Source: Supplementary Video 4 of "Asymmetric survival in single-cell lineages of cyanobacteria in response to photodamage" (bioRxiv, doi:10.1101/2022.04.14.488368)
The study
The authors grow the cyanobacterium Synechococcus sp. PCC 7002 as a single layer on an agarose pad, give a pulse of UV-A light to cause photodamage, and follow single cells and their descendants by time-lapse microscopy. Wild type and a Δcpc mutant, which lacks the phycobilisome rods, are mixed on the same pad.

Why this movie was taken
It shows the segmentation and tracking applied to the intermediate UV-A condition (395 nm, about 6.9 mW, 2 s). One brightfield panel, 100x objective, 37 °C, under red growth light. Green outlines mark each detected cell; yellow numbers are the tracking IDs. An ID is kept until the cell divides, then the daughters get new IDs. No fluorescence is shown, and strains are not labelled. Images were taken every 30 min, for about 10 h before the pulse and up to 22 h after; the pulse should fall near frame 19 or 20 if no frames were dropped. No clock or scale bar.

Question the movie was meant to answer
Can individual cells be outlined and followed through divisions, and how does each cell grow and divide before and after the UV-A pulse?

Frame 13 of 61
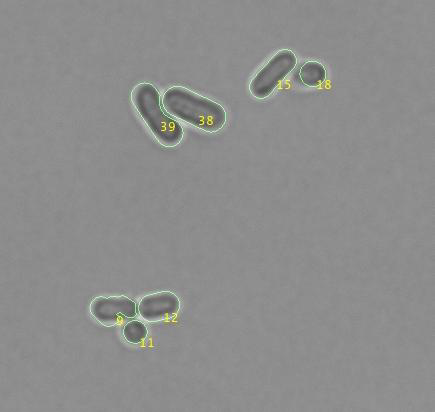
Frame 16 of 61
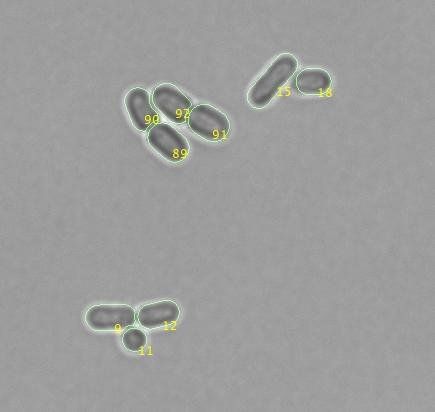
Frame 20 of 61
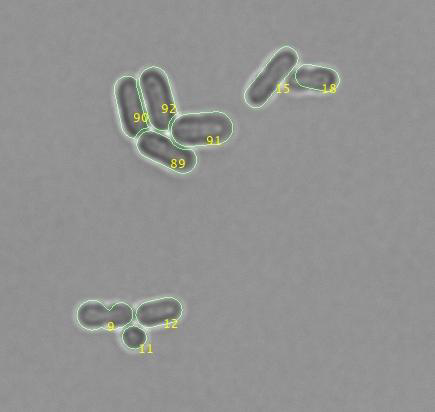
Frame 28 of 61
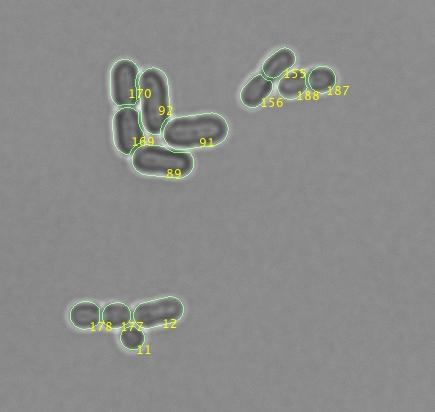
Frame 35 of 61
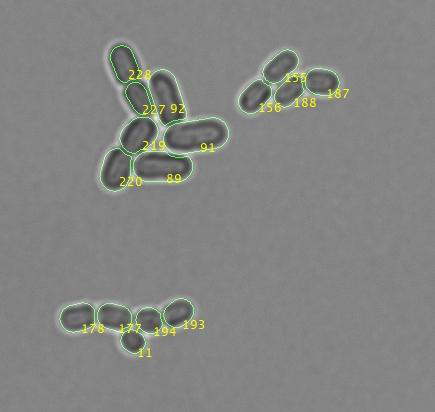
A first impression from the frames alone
Sisters with matched histories take opposite fates after one shared pulse. Seen: 89 and 90 are born together by frame 16, grow alike, touch, and stop together after about frame 20. Only 90 restarts (by frame 23), divides by frame 26 and founds 16 cells. Cell 89 never resumes steady growth and collapses by frame 53. The cousins 91 and 92 also fail. Strain, age, medium and position within a few cell widths are nearly the same, so a small difference seems to be turned into an all-or-none outcome. Inference: this would fit a threshold between photosystem II damage and repair, or unequal partitioning of thylakoids, repair proteins or chromosome copies at the division of 39. Nothing in this movie measures any of these.

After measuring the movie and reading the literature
Sister cells split fates after shared UV pulse
In one colony, 1 of 4 related cyanobacterial cells restarted growth after a UV-A pulse and founded 16 cells, while its similar-looking sister and two cousins stopped for good; this is the paper's own headline result, and this very colony is its Figure 3b.

In one wild-type colony, 1 of 4 related cells restarts growth after a UV-A pulse, and 3 of 4 stop for good. The first reader saw this correctly. Why it happens is untested: no cell has a measured dose, photosystem II yield, repair signal or genome count.

Seen: sisters 89 and 90 grow alike to frame 20 (67.2 and 66.4 px) and pause. Cell 90 reaches 84.2 px at frame 25, while 89 is 69.5. Cell 90 has divided by frame 26, and 16 descendants are outlined at frame 61. Cell 89 stays flat, then shortens at frame 53 without lysing. Cousins 91 and 92 also fail, so 1 of 2 sister pairs splits.

Video 3 shows the same field in fluorescence. Just before the pulse the sisters were similar (chlorophyll 85.9 and 82.3, phycobilisome 108.7 and 108.8), to within about 7% given mask placement. They were not identical: 90 was narrower throughout frames 18-25, and at frame 21 its median signals were already 5-6% lower. From frame 21 to 22 the phycobilisome signal fell in 90 and in none of the three failing cells. The failing cells flared in chlorophyll at frames 33, 48 and 51-52. All of this rests on one survivor and display-scaled pixels.

The split did not recur in the three other movies. The second wild-type colony of Video 3 stopped completely; at high dose all shown cells stop, and at low dose shown colonies grow. The authors' dose table supports a threshold: 6 of 35 conditions are asymmetric, between 10 where all cells grew and 19 where all stopped. A weak UV gradient is not excluded, although the sisters are equally far from the stopped colony (276 and 278 px). Pigment level alone does not order the fates, since failing cousins lie above and below the survivor. Cell width, repair proteins and chromosome copies stay open.

The finding is not new. It is the paper's title and abstract, and Figure 3b is this very colony. The authors report 10 of 19 wild-type colonies as asymmetric and propose non-genetic heterogeneity or unequal genomes. I did not find a sister-versus-random comparison or a test of pre-pulse predictors in the text. What remains new here is one pair's fluorescence comparison, a lead only, so I score it low.

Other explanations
(1) UV gradient across the field, about 10%. Against: sisters show similar frame 19-to-20 jumps (chl x1.33 in 90, x1.31 in 89; pcb x1.58 and x1.53) and are equally far from the fully stopped colony (276.2 and 277.6 px in Video 3). For: that colony stops completely, its chl ratio at frame 22 over 19 is higher (1.34 against 1.03), and the two failing cousins lie slightly nearer to it (260.4 and 253.2). The jump mixes dose with response, so it is not a dosimeter. (2) Unequal pigment or antenna. Against: similar sister signals at frame 19, and the failing cousins lie on both sides of the survivor (chl 92 = 97.9, 91 = 79.7, 90 = 85.9). Not against small differences below about 7%. (3) Cell width or size. For: 90 is the narrowest of the four in every frame 18-25; one survivor, masks between touching cells, untested otherwise. (4) Unequal repair proteins or chromosome copies, or mutation: untested; the paper offers unequal genomes. (5) Tracking or segmentation error: rejected by raw frames, Video 3 and the paper's lineage.

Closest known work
The nearest paper, and the only one opened, is the source preprint itself (10.1101/2022.04.14.488368; no PMC id): same colony, same claim. What is left as new is only the sister-to-sister fluorescence comparison around the pulse, in one pair. Seen as search openings only, not opened: PMC9415839 (review of cyanobacterial regulated death and survival; same theme, mainly biochemical and morphological data); PMC6275512 and PMC5310064 (single-cell cyanobacterial growth and division; no photodamage fate in the opening); PMC12642563 (yeast arresters and recoverers after a nutrient shift; same all-or-none pattern, other organism and stress).

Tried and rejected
My first draft said 90 lay farthest from the stopped colony; measurement shows 89 is equally far, so that is withdrawn. It also called the sisters equal until frame 22; medians already differ by 5-6% at frame 21. Colour-threshold outline filling failed, replaced by seeded watershed. Masks at frames 16-17 and of cell 285 at frame 50 spilled over and were discarded. Fluorescence ratios as a UV-dose map were inconclusive. Searches found no independent report of split sister fates after photodamage in cyanobacteria, in open titles and abstracts only.

